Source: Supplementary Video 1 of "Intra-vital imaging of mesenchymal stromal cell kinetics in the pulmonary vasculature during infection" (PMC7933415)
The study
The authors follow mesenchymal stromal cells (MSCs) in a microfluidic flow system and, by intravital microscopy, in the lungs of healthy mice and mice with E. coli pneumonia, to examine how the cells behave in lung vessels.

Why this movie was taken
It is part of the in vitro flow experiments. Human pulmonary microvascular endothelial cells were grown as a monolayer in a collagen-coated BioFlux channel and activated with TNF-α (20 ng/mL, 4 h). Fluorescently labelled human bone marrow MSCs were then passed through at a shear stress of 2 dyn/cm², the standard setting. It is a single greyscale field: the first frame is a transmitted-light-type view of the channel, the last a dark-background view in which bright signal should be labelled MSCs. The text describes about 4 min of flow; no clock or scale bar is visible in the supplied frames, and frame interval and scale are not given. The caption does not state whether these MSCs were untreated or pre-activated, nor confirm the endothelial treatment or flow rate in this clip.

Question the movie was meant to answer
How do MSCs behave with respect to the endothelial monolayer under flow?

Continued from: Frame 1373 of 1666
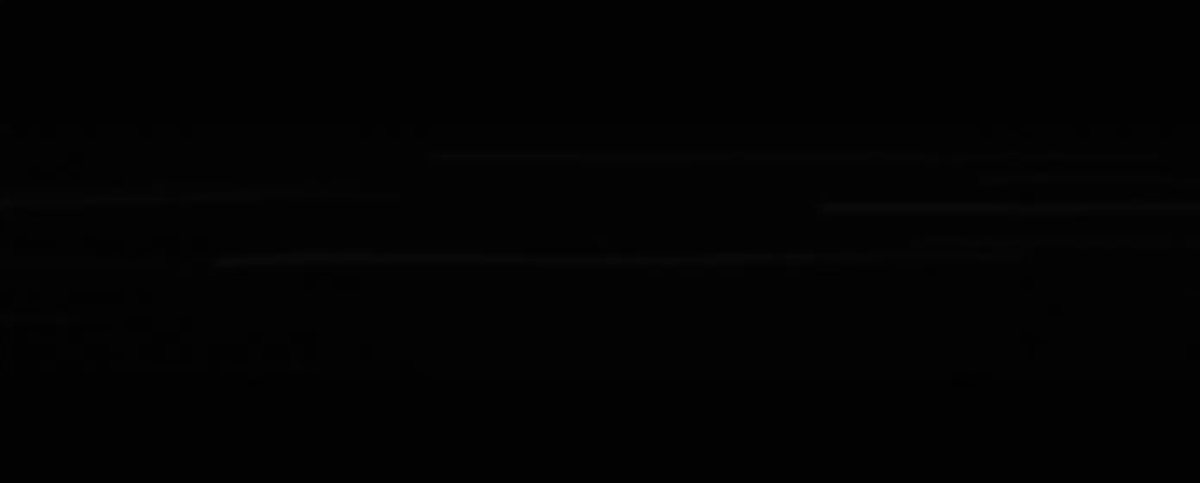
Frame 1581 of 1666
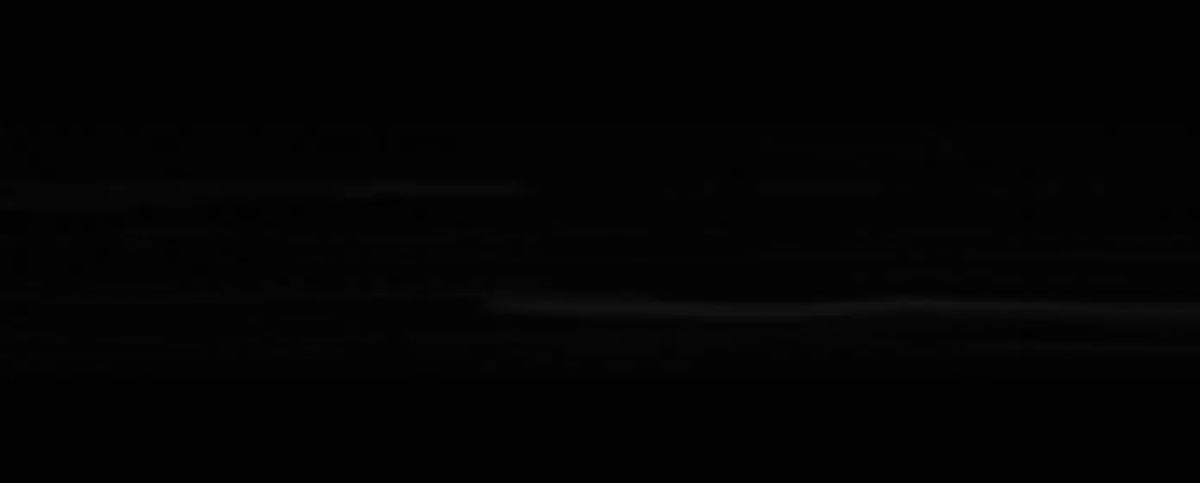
Flow is still moving MSCs over the endothelium without firm capture, and cells now cover much more of the bed in each exposure. On lines near both margins, followed cells travel at least half of the field and once at least three-quarters, about double what such lines showed before. Their paths are also broader and dimmer. Faster flow or a longer exposure could lengthen them, but the blur suggests the focus has moved up to cells higher in the channel, where fluid runs fastest. If so, the bed is seen less sharply for a time, and dim MSCs held on it could be missed.

Traffic does not stop. Many faint paths cross the channel, then a broad, bright group passes mid-channel around frames 1489 to 1516. The compact signal at the downstream edge is the end of that passage: it starts where the bright path ended one exposure earlier, so it is a cell or clump leaving, not an arrest. Only briefly, around frames 1540 to 1552, do just two or so paths remain, and no bright point is left on the bed.

A brighter group then crosses the lower half, covering nearly 60% of the field before reaching the edge. Its path bends in the downstream part, while an upper path in the same exposure stays straight. Vibration should shift both, so local deflection by a fixed feature remains the better guess.

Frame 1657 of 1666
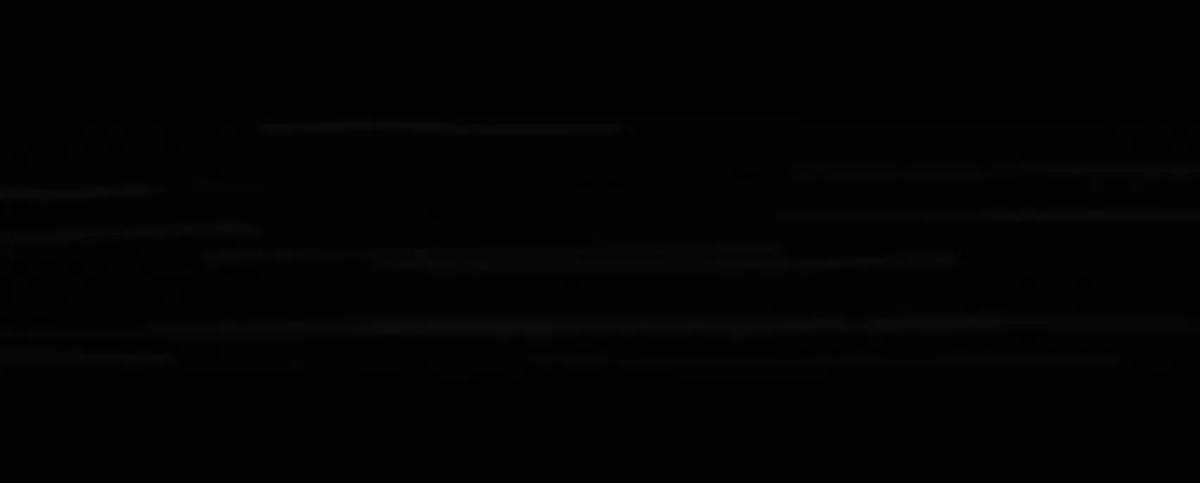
Flow is still overriding adhesion as the movie nears its end, and this stretch of endothelium has visibly retained no MSC. A bright group, probably a clump or several cells abreast, enters the upper half, covers about half the field in one exposure, then resumes exactly where that path ended and leaves without slowing or shedding a held cell. Fainter cells follow. One near the upper margin covers about 30% of the field, against nearly half for mid-channel cells, again fitting laminar drag. The paths are narrow once more, so a labelled cell held on the bed should now show as a point, and none does. A lower-half cell bends downstream where others did, further supporting a fixed obstacle.

Across the movie only one cell was clearly held, creeping for three exposures before it broke away. So contact can slow an MSC here, but it is rare and did not lead to arrest. Probably most MSCs travel too high or too fast to form enough VLA-4 bonds, and their lack of strong E-selectin ligands (PMC7726227) may leave few contacts time to mature. Without a lower-shear or unactivated comparison, the movie cannot separate poor contact from weak adhesion. In lungs, by contrast, narrow capillaries can trap MSCs by size.

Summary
The channel models an inflamed lung microvessel, where flowing MSCs stay only if adhesive bonds outlast drag. At the start (frames 1–89), scattered resident bodies lie between the walls. They are probably endothelial cells or debris, and monolayer confluence cannot be judged. Most of this stretch is one held exposure, so it says little about how firmly they are attached. The transmitted light is then turned down.

By frame 381, labelled MSCs enter and streak through in suspension. Matching paths in successive exposures (frames 421–445) show them crossing about half the field without obvious slowing. Delivery comes in waves, with lulls near 780, 1020, 1190, 1370 and 1550. Cells near the margins generally move more slowly than those mid-channel, as expected in laminar flow. From about 1369 to 1588 cells cover more of the field per exposure, and for most of that time their paths are broader. They are probably higher in the channel, or the flow is faster.

Between 883 and 921, one MSC is held on the bed for three exposures. It creeps about two cell diameters per exposure, then breaks free at about twenty times that speed. No labelled cell is visibly retained at the end. Each exposure spans about 12 movie frames, but its real duration is unknown, so speeds cannot be given; the text describes about 4 min of flow.

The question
The movie answers partly. In this field, nearly all visible MSCs pass over the channel bed without adhesion. Frames 421–445 show this well, because cells resume where their paths ended and leave no bright spot behind; frame 1657, again with narrow paths, shows the bed without retained cells late on. Frames 883–922 show the exception: slow, rolling-like creep followed by release, so contact can brake a cell without holding it.

The movie does not show why. The endothelium is invisible during flow, cell height is unknown, and very brief bonds or dim retained cells could be missed. MSC treatment, endothelial activation and shear are unconfirmed for this clip. A companion clip (Supplementary Video 2), whose conditions are not stated here, shows many round labelled cells holding their places while others streak past, so the near absence of capture here should not be generalised.

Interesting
First, the tethered cell could have formed VLA-4–VCAM-1 bonds that failed to mature. Confidence is high that one cell was slowed and released, because its light is constant and matches the path that leaves the spot. Confidence is low in the cause: it was caught less than a cell's width downstream of a resident body, so a snag could look the same. Faster imaging with a labelled endothelium, lower shear and blocking antibodies would test it.

Second, paths bend at the same places throughout the movie, both downstream in the lower half and in the upstream third, which rules out vibration as the main cause. Some bends lie beside resident clusters, so raised cells could steer MSCs and alter their contact with endothelium. Confidence is moderate, because a fixed optical distortion could also bend them. Mapping the paths onto endothelial height, and sending inert beads over the same field, would separate these.

Third, bright groups keep together across exposures (for example 421–433, 1489–1504 and 1600–1624). Clumps would raise drag on any bonds here, and could favour lodging in narrow capillaries. Confidence is low to moderate, because neighbouring single cells or defocus could mimic clumps. Short-exposure, two-colour MSC mixtures, with and without filtering, would test this.

